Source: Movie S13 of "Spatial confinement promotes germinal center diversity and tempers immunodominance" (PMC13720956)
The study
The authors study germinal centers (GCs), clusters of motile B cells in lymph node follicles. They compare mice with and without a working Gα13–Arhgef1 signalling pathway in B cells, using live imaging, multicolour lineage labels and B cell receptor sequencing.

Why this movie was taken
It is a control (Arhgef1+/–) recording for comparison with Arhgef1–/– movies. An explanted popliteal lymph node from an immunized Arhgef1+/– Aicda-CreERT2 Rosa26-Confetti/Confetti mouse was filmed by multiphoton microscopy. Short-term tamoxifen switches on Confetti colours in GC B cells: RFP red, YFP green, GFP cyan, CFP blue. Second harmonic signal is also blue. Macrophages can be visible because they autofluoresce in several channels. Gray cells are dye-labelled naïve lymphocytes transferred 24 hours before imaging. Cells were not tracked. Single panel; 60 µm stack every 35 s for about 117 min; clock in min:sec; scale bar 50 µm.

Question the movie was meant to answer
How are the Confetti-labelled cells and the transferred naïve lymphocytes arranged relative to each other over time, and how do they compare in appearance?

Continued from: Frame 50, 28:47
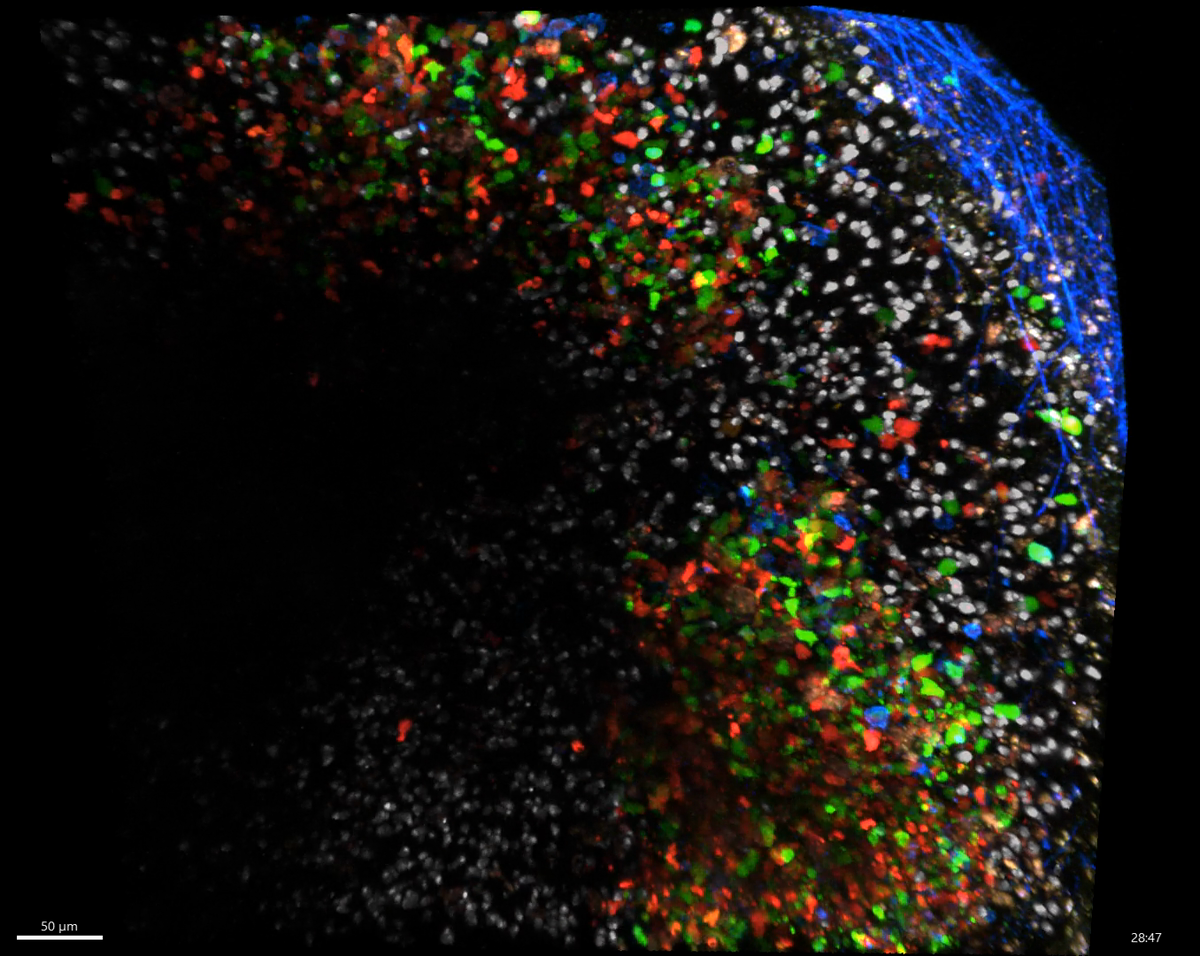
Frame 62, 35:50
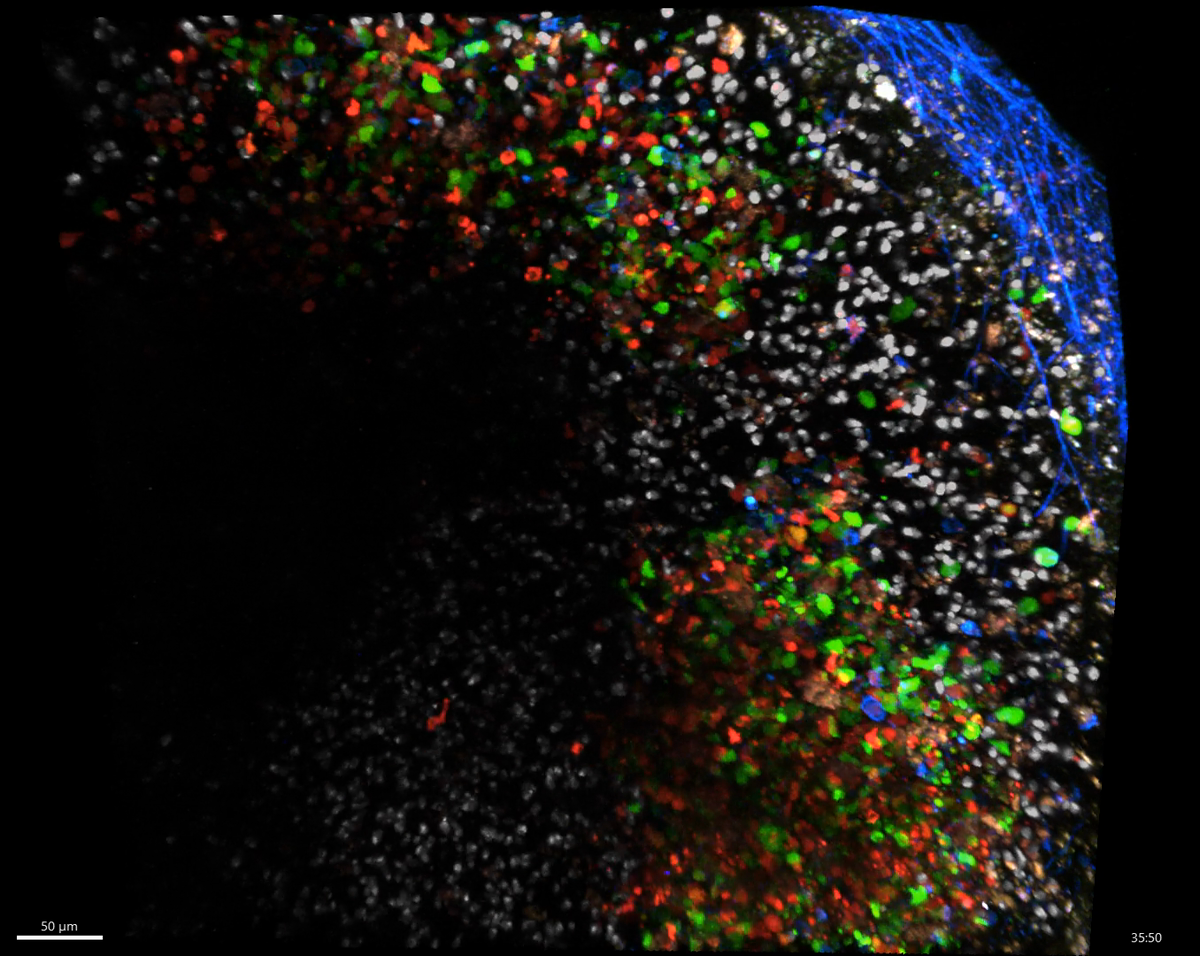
One RFP cell that had been wandering among the naïve lymphocytes draws back to the lower germinal center, while two others beside it are lost from view. The thinner RFP cell, probably the one that left the tip earlier, overlaps a second RFP body by 31:08, then pulls in over about 15 µm to lie against the granular macrophage at the cluster tip by 35:00–35:50. The second body moves nearly 20 µm toward the tip by 32:19, but dims and disappears just short of it. The larger RFP cell does not return: it narrows and fades roughly where it was by 32:19, probably leaving the imaged depth. Return therefore happens, but slowly and for only one of three cells here. Their dim YFP/GFP-range companion does not follow, edging slightly outward.

A cell carrying RFP and CFP-range signal crawls about 30 µm from the lower toward the upper cluster; two Confetti alleles allow such dual labelling. The deep RFP cell extends, advances about 25 µm by 32:19, then stalls, still stretched. Near the capsule, the crawling YFP cell shrinks from view against its rounded neighbour, so separation and a change of depth cannot be told apart. Cluster borders hold, and naïve cells remain small, oval and mostly excluded.

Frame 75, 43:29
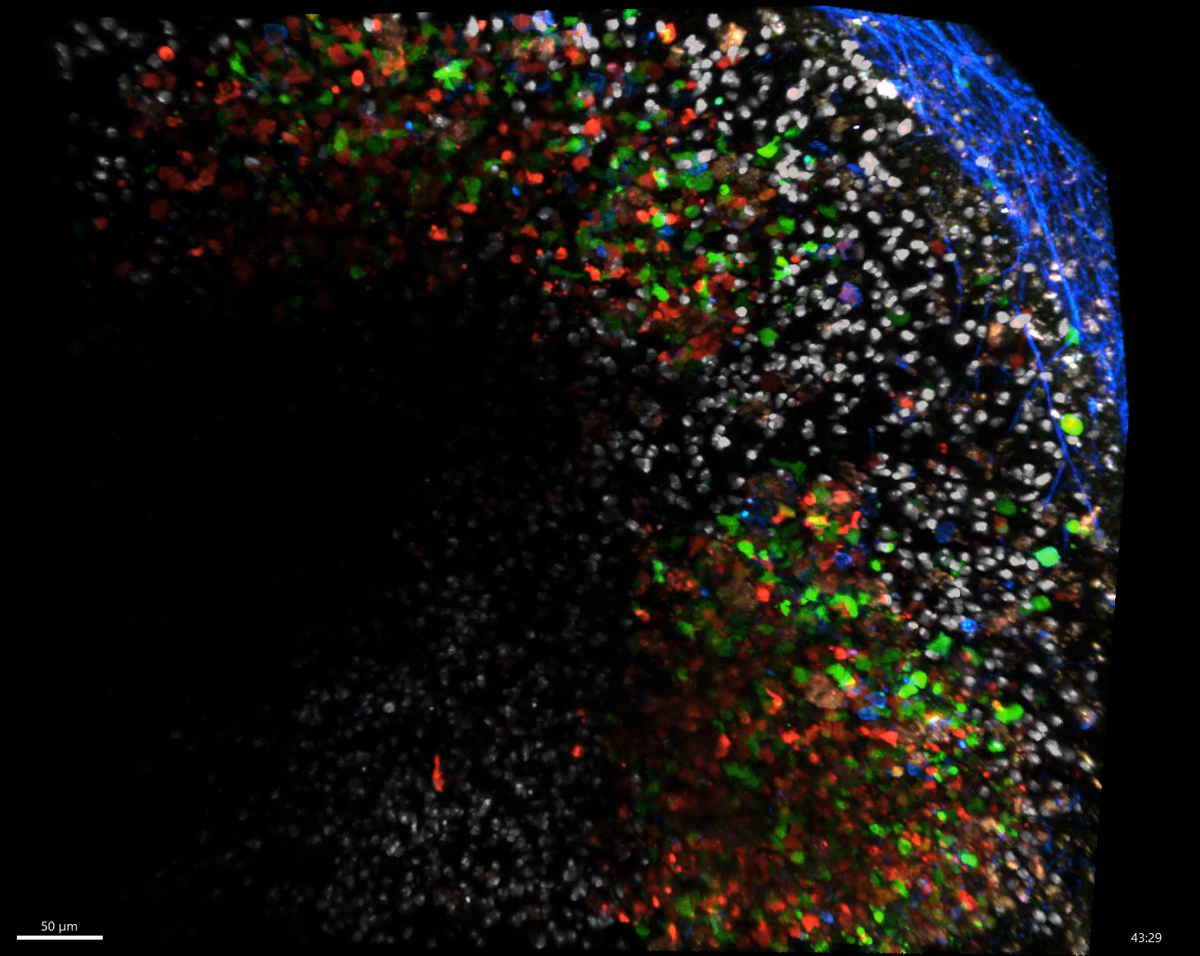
The germinal centers keep their borders, while the outlying cells show that motility depends on state as well as location. The deep RFP cell, far from the lower cluster, stays stretched until 38:11, draws into a compact shape by 39:57, holds there to 41:08, then elongates again, ending about 35 µm from where it began. It was therefore pausing, not permanently stalled, and its heading does not take it to the cluster. A smaller RFP cell nearby hardly moves.

Between the clusters, the RFP/CFP-range cell shifts about 20 µm in stages but does not join the upper cluster. A YFP cell at that cluster's edge crawls out about 25 µm into the naïve-cell zone, most of it between about 37:00 and 41:00, and inches on after 42:18. RFP cells beside the lower tip stretch, then fade by 43:29, perhaps leaving the stack.

Inside the lower cluster, a large, granular, multichannel cell stays put while Confetti cells change around it, probably a tingible body macrophage, a cell type known to be non-migratory in GCs (PMC7614509). Naïve cells remain small, oval and mostly outside.

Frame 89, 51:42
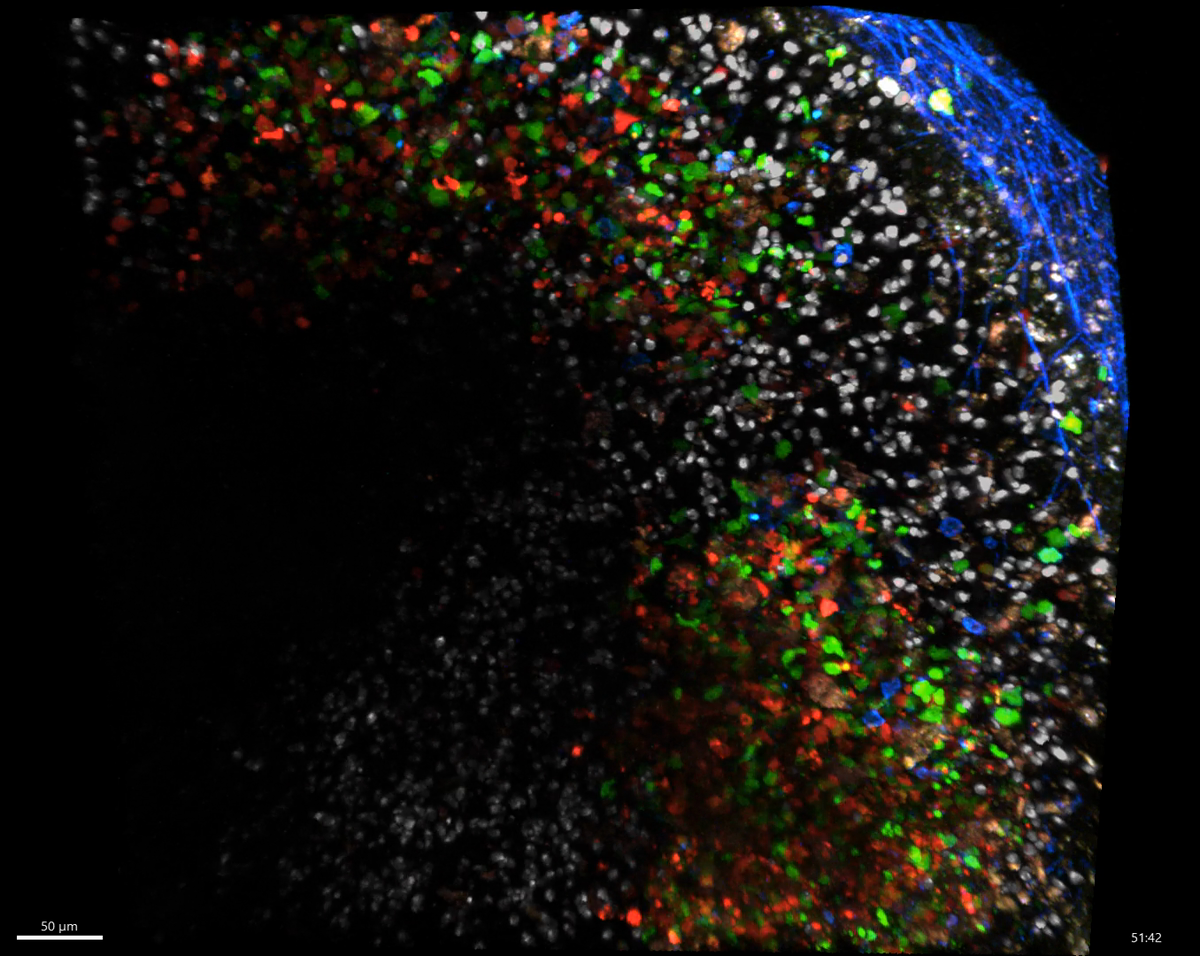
The upper germinal center keeps its border while labelled cells move across the surrounding zone in opposite directions, which fits exchange at a stable edge. The YFP cell at its lower edge, probably the one already edging outward, crawls about 35 µm into the naïve-cell zone, toward the lower cluster, and dims as if deepening. The RFP/CFP-range cell goes the other way, running nearly 30 µm to the upper cluster's edge by 48:46 before becoming untraceable by 50:32. It may have entered or changed depth.

The deep RFP cell bends, thins by 46:25 and is gone by 47:35, probably crawling out of the stack without returning. At the capsule, a YFP-range cell appears by 46:25, rounds up and shifts about 25 µm along the collagen. It could be in the subcapsular sinus, or be an autofluorescent macrophage. The probable tingible body macrophage and several CFP-range cells barely move. Naïve lymphocytes keep reshuffling, smaller, more uniform and still sparse inside both clusters.

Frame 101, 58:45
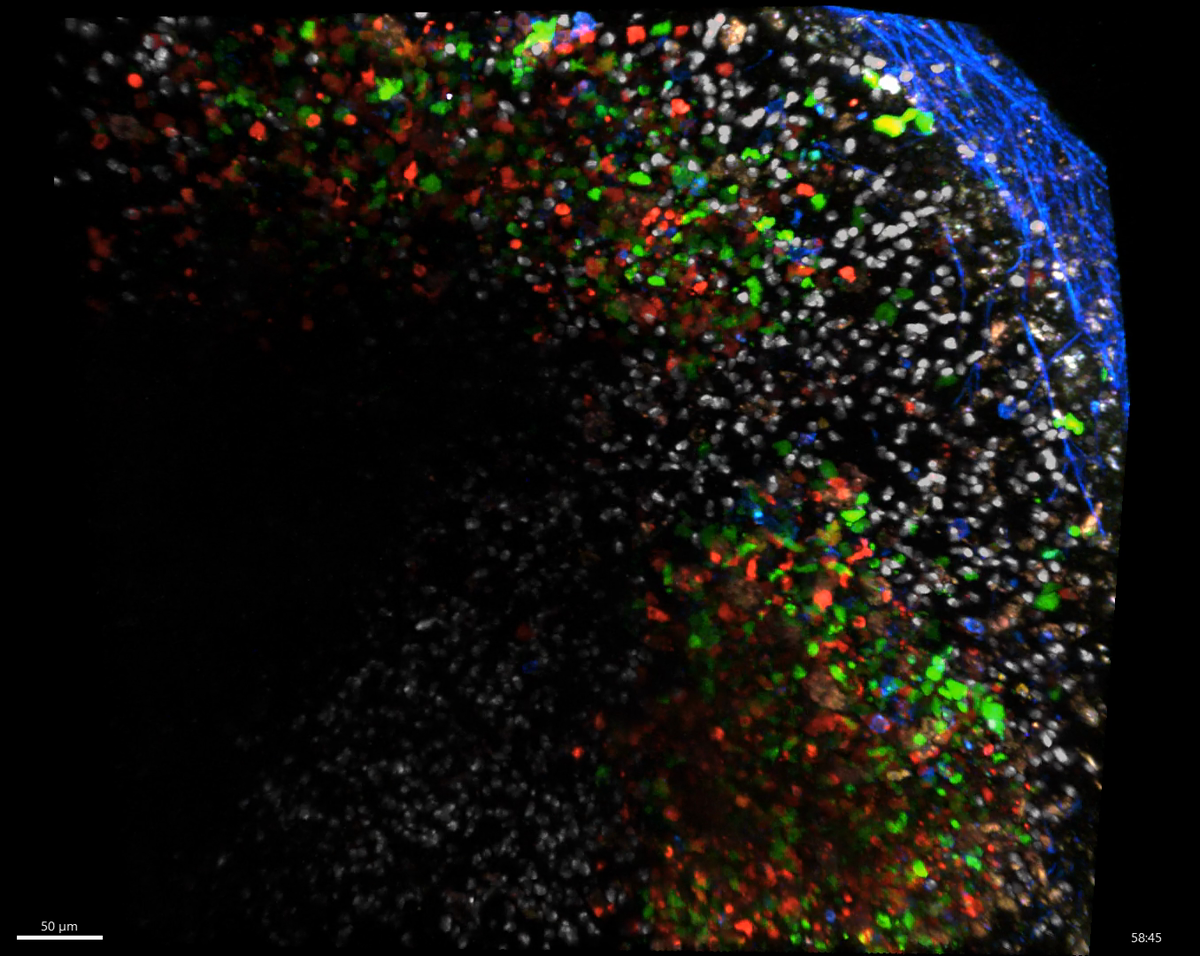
A labelled cell leaves the lower germinal center's tip, and this time the departure is visible from the border outward. By 52:53 a YFP cell bulges from beside a brighter YFP cell at the tip; it crawls about 20–25 µm into the naïve-cell zone, trailing a thin tail back toward the cluster at 54:03–55:14, and has detached as a compact cell by 56:24. The brighter cell stays behind. By 57:35 the leaver is nearly lost from view, so whether it went farther or deeper is unknown.

The upper border shows two-way traffic in adjacent cells. An RFP cell visible at its edge by 52:53 crawls about 25 µm outward, mostly before 57:35. The neighbouring CFP cell flattens against it around 54:03–55:14, then edges about 15 µm back toward the cluster. Opposite headings at one place suggest cell-intrinsic state, not only a shared local cue, helps set direction.

The YFP-range cell at the capsule leaves the collagen and moves steadily inward about 30 µm, making a resident macrophage less likely; a second cell or lobe touches it by 58:45. A dim YFP cell and a CFP-range cell in the follicle barely move. Naïve lymphocytes reshuffle, still smaller and mostly excluded.

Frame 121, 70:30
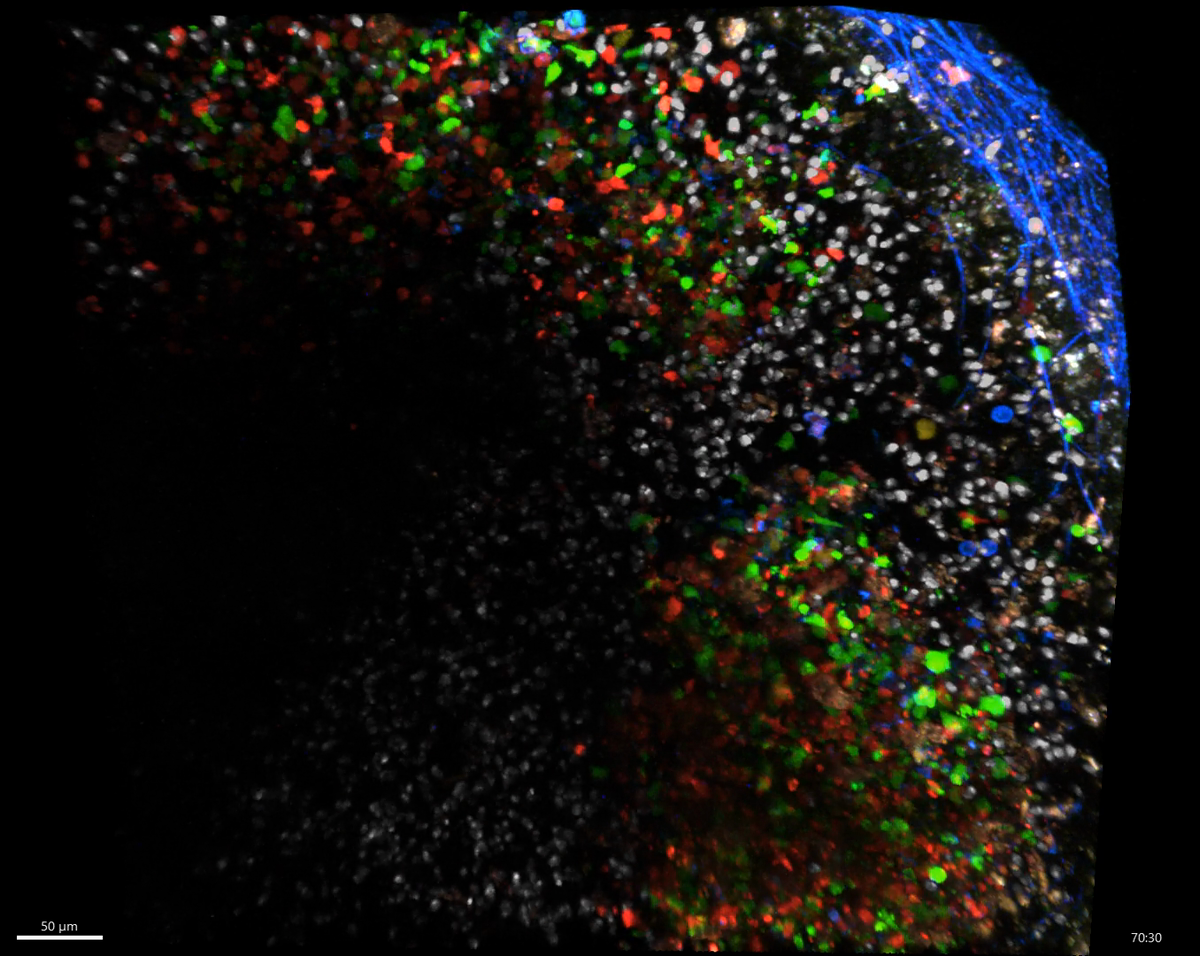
A second labelled cell divides outside the germinal centers. Between the lower cluster and the capsule, a round CFP cell about 13 µm across, long sessile, elongates from 65:13, develops a cleft by 66:24 and is two bodies of nearly equal size by 67:00, which move apart by 70:30. No other CFP cell approaches, so arrival is unlikely; a dividing plasmablast is the probable identity.

At the upper germinal center, the capsule-side border is becoming less sharp. Confetti cells now occupy part of a zone about 15–30 µm beyond the original edge where there were almost none at first, mixed with naïve cells. The RFP cell that crossed outward idles until about 62:52, elongates by 64:38, then shifts 15–20 µm alongside the border rather than dispersing. A spiky YFP cell keeps changing shape with little net movement.

At the capsule, the YFP pair separates by 60:31; one cell continues inward about 25–30 µm by 64:38 before its track becomes uncertain, supporting a migrating lymphocyte. Beyond the lower cluster's tip, a lobed CFP/RFP-range cell brightens by 60:31 and moves about 15 µm away from the tip. A rounded YFP/RFP-range cell appears by 66:24, probably from another depth. Naïve cells reshuffle, still sparse inside the lower cluster.

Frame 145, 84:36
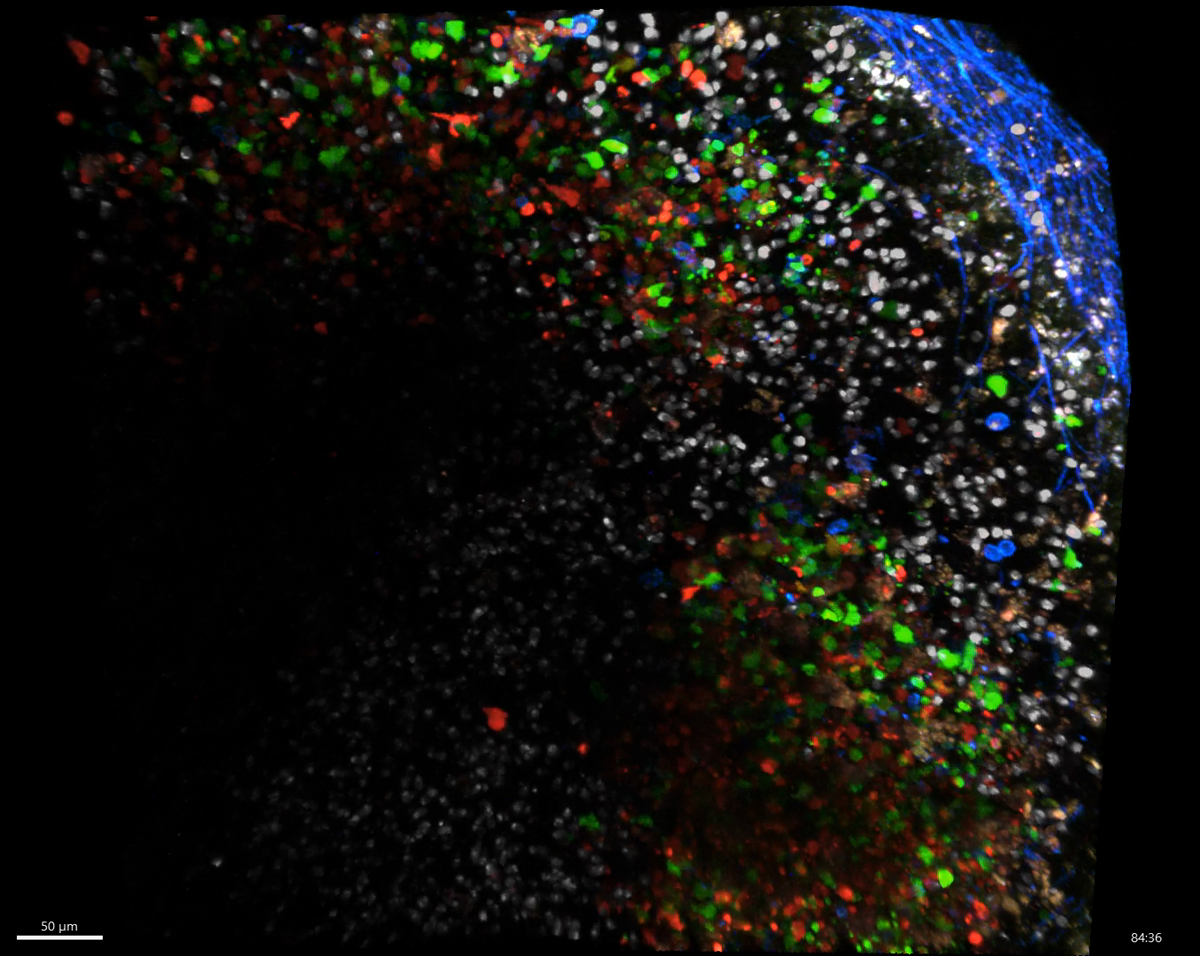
The upper germinal center's capsule side stays mixed, with Confetti cells scattered among naïve cells beyond the original edge, while its core remains dense. The lower cluster keeps its outline but its labelled cells are fainter; naïve cells are not replacing them, so fading or a change of depth is likelier than an exodus.

The lobed CFP/RFP-range cell beyond the lower tip travels about 30 µm over these 14 minutes, turning back toward the tip's capsule-side flank and becoming ragged. Its signal matches the labelled CFP cells rather than the speckled macrophages. Because Confetti CFP sits on the membrane (PMC6900974), ruffles show strongly, so this may well be a labelled B-lineage cell; a dendritic cell or phagocyte is possible but not indicated.

Near the capsule, a YFP/GFP-range cell crawls over 30 µm, along the collagen and then inward, mostly after 75:12. It touches a rounded, stationary CFP cell around 79:54–82:15, then moves off about 10 µm, suggesting a brief contact. The two CFP daughter cells stay close together.

The rounded YFP/RFP-range cell shrinks from view by 77:33, probably changing depth. An RFP cell appears by 79:54 among deep naïve cells, then moves back and forth about 10–15 µm without heading toward the lower cluster.

